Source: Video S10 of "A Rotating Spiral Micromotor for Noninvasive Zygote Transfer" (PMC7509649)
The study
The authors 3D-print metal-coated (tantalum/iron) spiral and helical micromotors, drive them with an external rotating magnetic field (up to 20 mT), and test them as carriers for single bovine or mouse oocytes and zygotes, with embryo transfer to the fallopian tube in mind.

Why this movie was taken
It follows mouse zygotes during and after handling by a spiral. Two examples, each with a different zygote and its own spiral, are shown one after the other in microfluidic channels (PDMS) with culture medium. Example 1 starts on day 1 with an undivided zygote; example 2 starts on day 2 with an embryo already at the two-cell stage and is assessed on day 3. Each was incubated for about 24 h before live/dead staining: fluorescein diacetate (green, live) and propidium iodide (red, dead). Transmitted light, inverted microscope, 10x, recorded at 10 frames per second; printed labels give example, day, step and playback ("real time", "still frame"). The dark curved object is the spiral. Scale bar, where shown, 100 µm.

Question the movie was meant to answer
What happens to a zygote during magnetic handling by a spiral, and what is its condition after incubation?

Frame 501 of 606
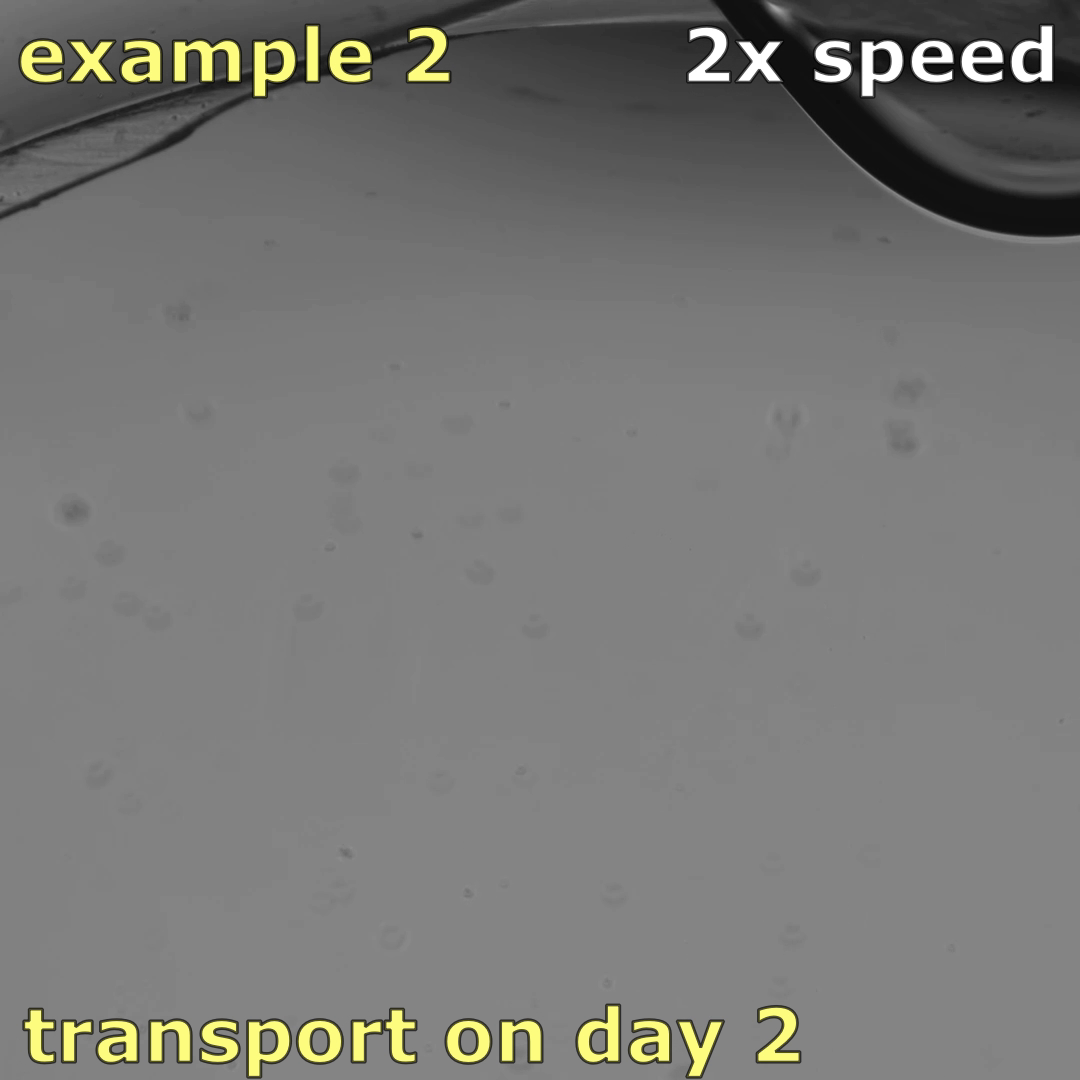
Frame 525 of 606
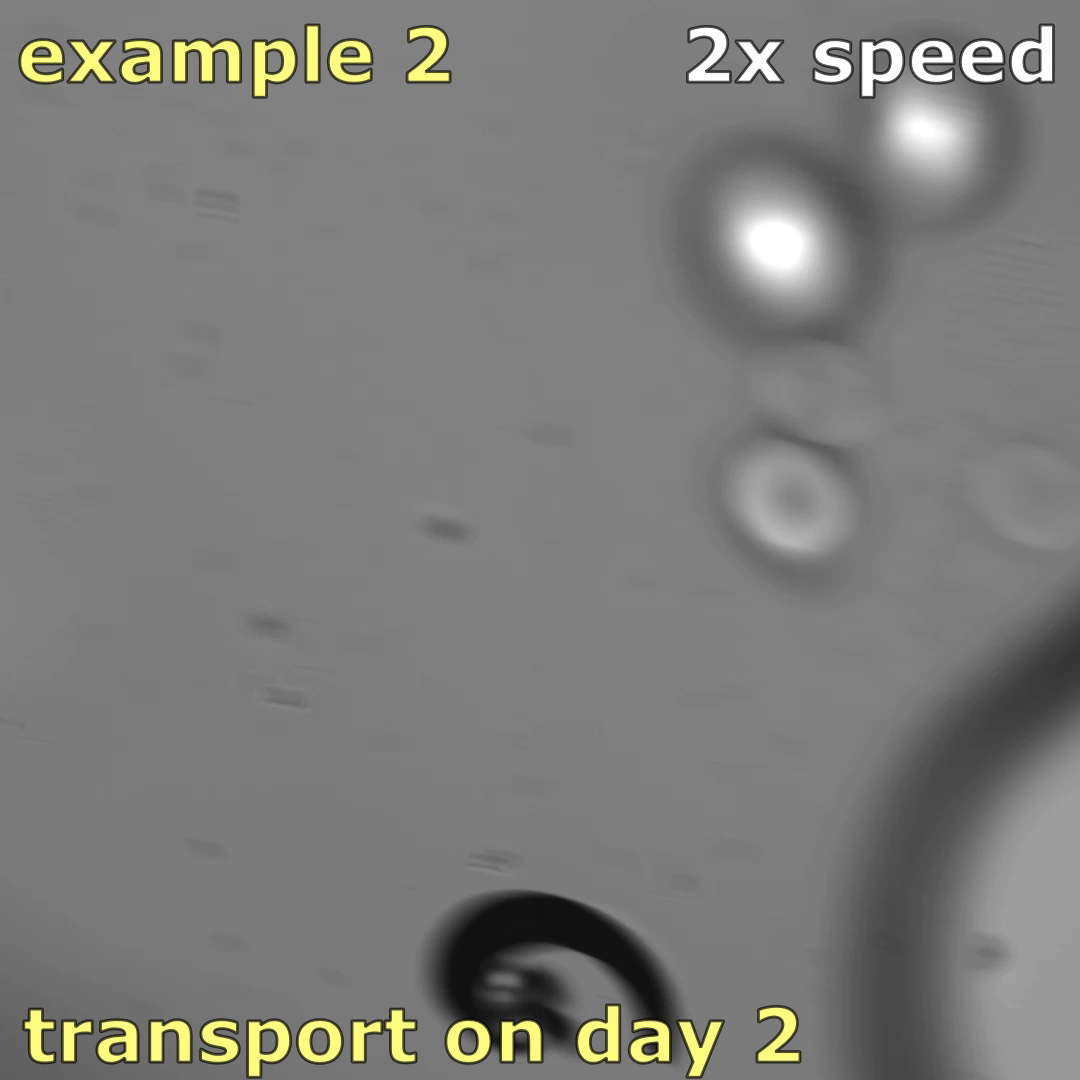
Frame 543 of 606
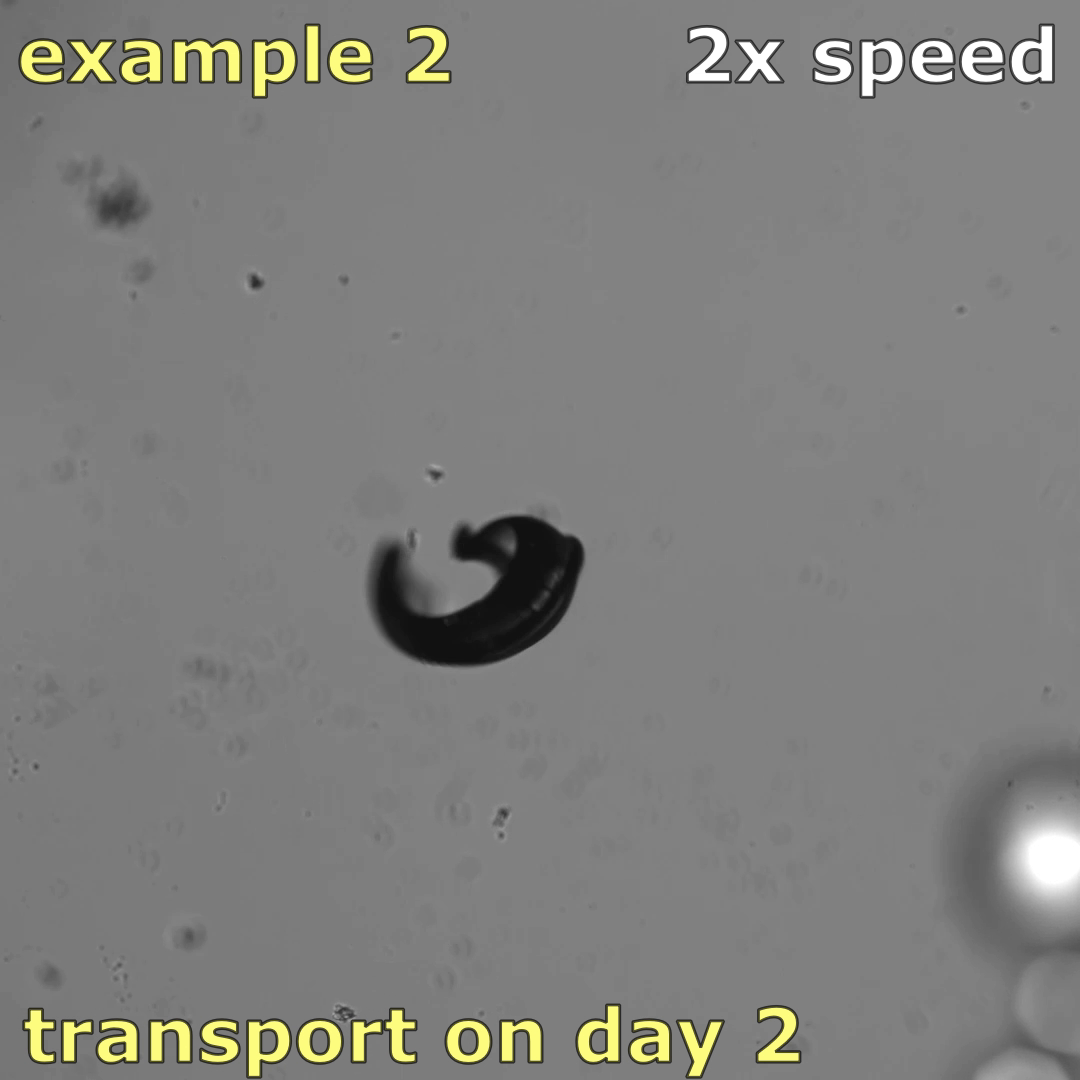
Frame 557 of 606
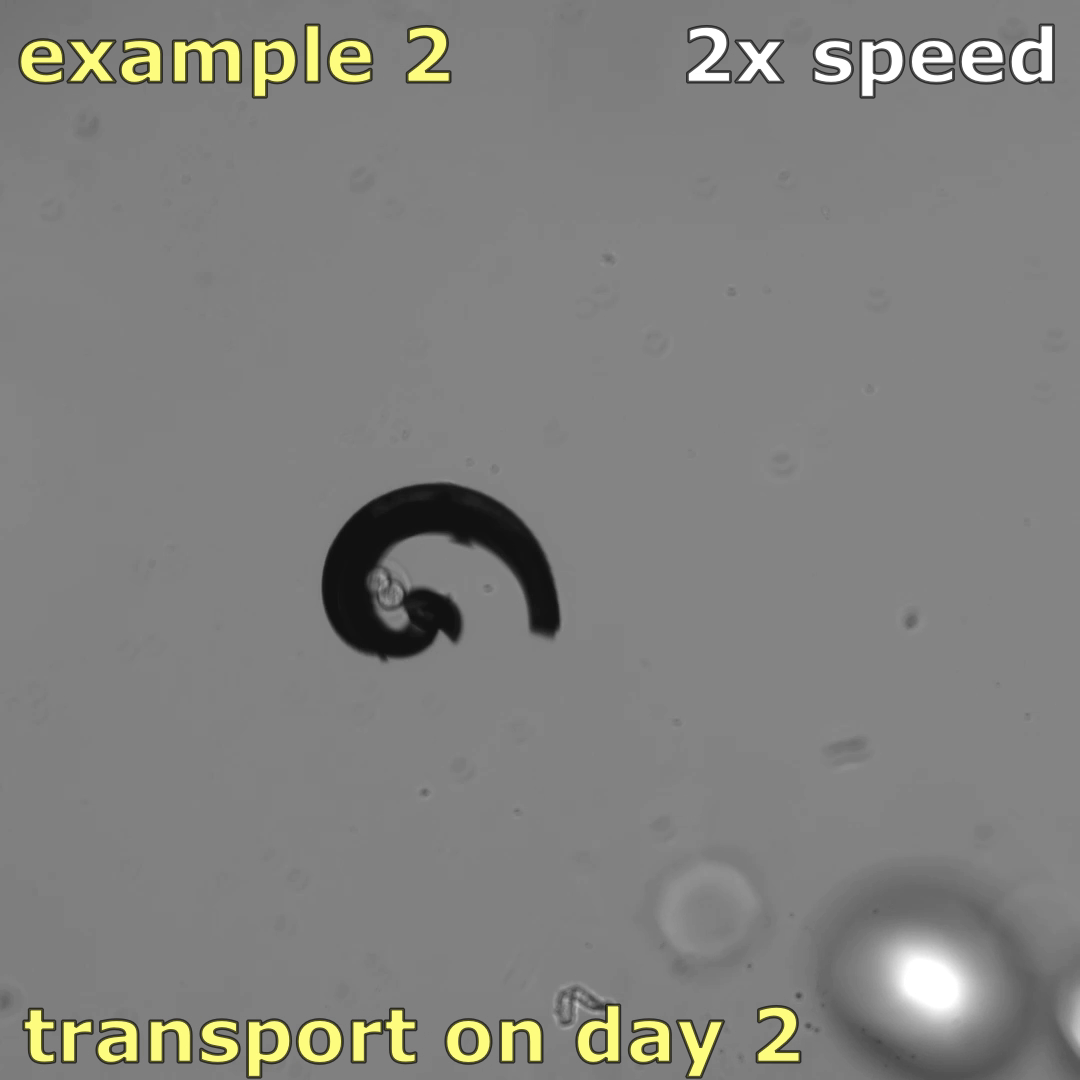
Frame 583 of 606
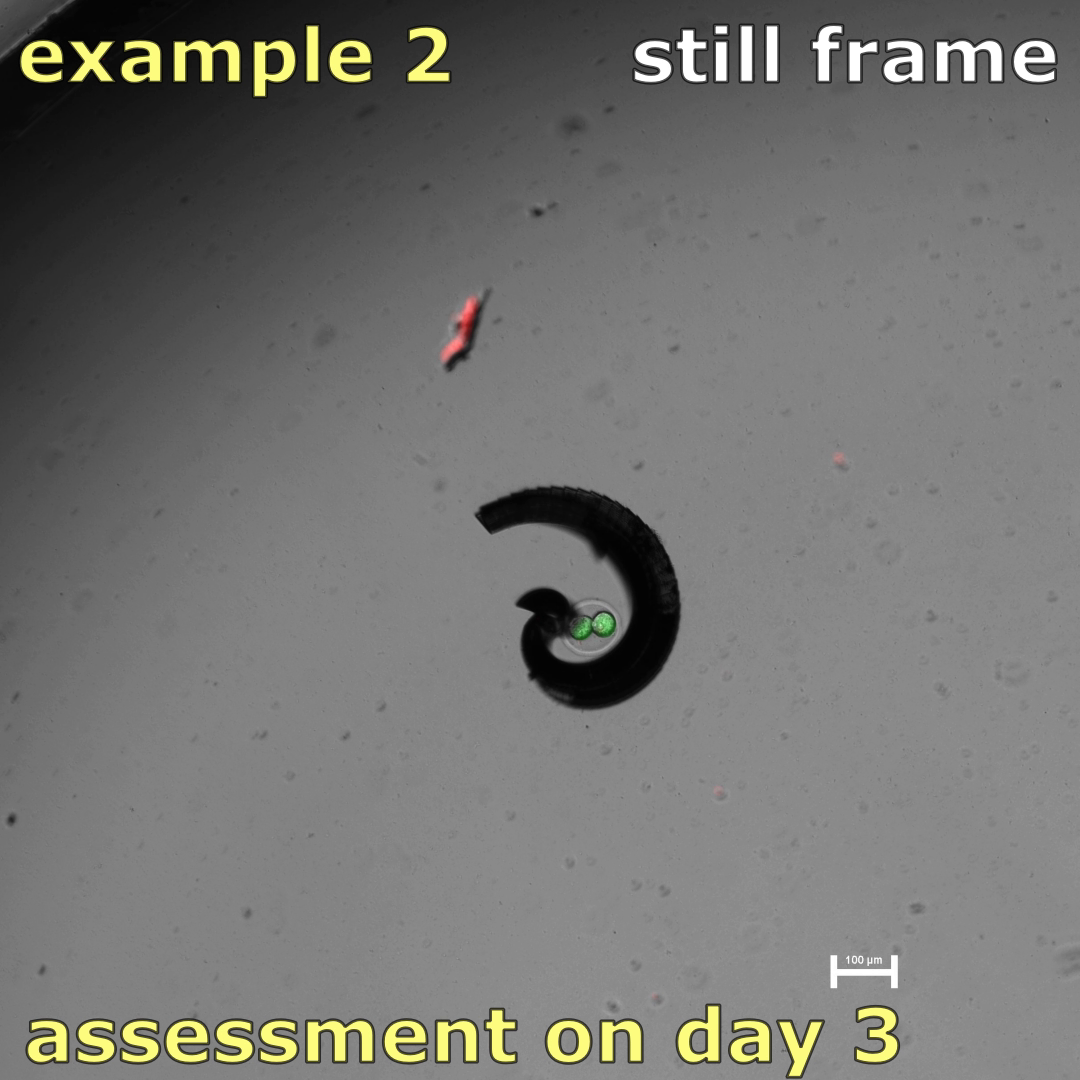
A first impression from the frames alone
Blastomeres lose about half their volume by day 3 while the zona keeps its size. Seen: the visible cells are about 45 µm across at the end of transport and 36–38 µm on day 3. The zona stays near 81 µm and fluorescein is retained. Known: cleavage halves cell volume, and hypertonic medium shrinks living cells without shrinking the zona. Inference: this is either water loss with intact membranes, or a four-cell embryo with two cells hidden. The two-cell reading would mean no division in about a day, so a live stain could be masking arrested development.

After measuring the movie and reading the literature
"Live" embryo stayed two-celled and looks shrunken
One mouse embryo that stained as alive after a day in a small rubber-walled channel still showed only two cells, and both looked about a third smaller in volume than the day before; why is untested.

What cannot be tested comes first. No osmolality, nuclear count, recovery test or unhandled sister exists for this embryo, so any cause is inference. The evidence is one embryo, two cells and one day-3 still.

The first reader said the two cells lost half their volume by day 3 while the zona kept its size. The direction holds; the amount does not. The spiral has the same span within about 1% in both images. In 11 of 11 accepted fits at frames 561-579 the outer cell edge is 30.3-31.1 px. On day 3 it is 26.6 and 26.4 px. That is about 46 to 40 µm, a volume loss near 35%, range 25-43%. An independent width profile agrees for cell A.

Some results weaken this. Four defocused or partly hidden day-2 fits give 26-29 px, two of them at day-3 size; the shadowed cell at frames 561 and 569 cannot be sized. Some profile widths of cell B fail, and one day-3 arc gives 27.8 px. The zona fits are too unstable to prove a constant size. I therefore keep about a one-in-four chance that the shrinkage is not real.

A hidden four-cell embryo would fit the cell size, since halving predicts about 24 px. But the exposed part of the zona is empty. A placement test leaves no hidden position for another such cell at plausible zona sizes, and at most 2% with the loosest settings. The paper's own text also calls it a two-cell embryo. A mouse embryo with two cells after this extra day is delayed or arrested; control embryos in a check were scored for four cells or more on day 3.

Water loss in concentrated medium is the best available cause. Regular PDMS plates can double medium osmolality over days, and hypertonic medium shrinks early mouse embryos and stops them after two cells. The channels had open inlets and small basins. Against it, example 1 shows full, flattened cells in frames 251-277 after a similar day. Stain addition, early degeneration and handling remain possible.

Fig. 6E shows this embryo and the text reads green as viable, while asking for detailed study of later development. It does not discuss the size or the missing division in the passages read. The biology is known; what is left is a narrow caution: in one of two examples, a live stain was shown without continued cleavage.

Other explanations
1. Four-cell embryo with two cells hidden. For: halving 30.6 px cells predicts 24.3 px, near 26.5. Against: exposed zona is empty; allowed hidden positions are 0% at zona inner radius 25-26 px, under 0.01% at 27, up to 0.5% at 28 and up to 2% at 29 with loose criteria. Assumes a round, rigid zona. About 0.05.
2. Focus or image-type difference. For: some day-2 defocused views give 26-29 px; day 3 is one still. Against: 11 of 11 accepted day-2 fits at 561-579 are larger, the day-3 image has sharp texture, Fig. 6E read by hand gives about 38 µm. About 0.2.
3. Early degeneration with esterase activity kept. For: would follow poor culture. Against: smooth outlines, no fragments visible. About 0.15; can coexist with the main reading.
4. Shrinkage caused by the stain step (0.5 µL acetone solution plus PI). No day-3 image before stain. About 0.1.
5. Different embryo. Spiral size and shape and the paper's account match. Below 0.03.
6. Handling or spiral caused the arrest: cannot be tested, no unhandled sister.

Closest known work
Nearest: PMC10604916 (opened, passages). Same: mouse embryos in hypertonic medium stop after the two-cell stage. Different: known osmolality, many embryos, no micromotor or live stain. 
PMC7779613 (opened, passages): zygotes shrink and early embryos arrest in hypertonic medium without glycine; same proposed mechanism. 
PMC6011063 (opened, passages): osmolality rise in regular PDMS plates; bovine embryos. 
PMC11475506 (opened, passages): mouse embryos in a PDMS device with water surround and no significant evaporation; shows PDMS itself need not do this. 
PMC7509649 (source, opened): same embryo, shrinkage not reported. 
Heo 2007 and Wang 2011 seen only in reference lists. 
Left as new: only the reading of this one published embryo.

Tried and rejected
First automatic circle fits locked onto the spiral (a check returned nothing). Dark-ring size rejected as main measure because defocus shifts it. Zona fits too unstable. Fits to shadowed cells at 561, 563, 565, 569 unstable or failed. Example 1 day-2 transmitted cells could not be fitted by circles, and its fluorescence widths (33-35 and 27 px) were not compared with transmitted widths because blur sets the edge. A contact-sheet view of S7 and S9 gave no long follow-up.

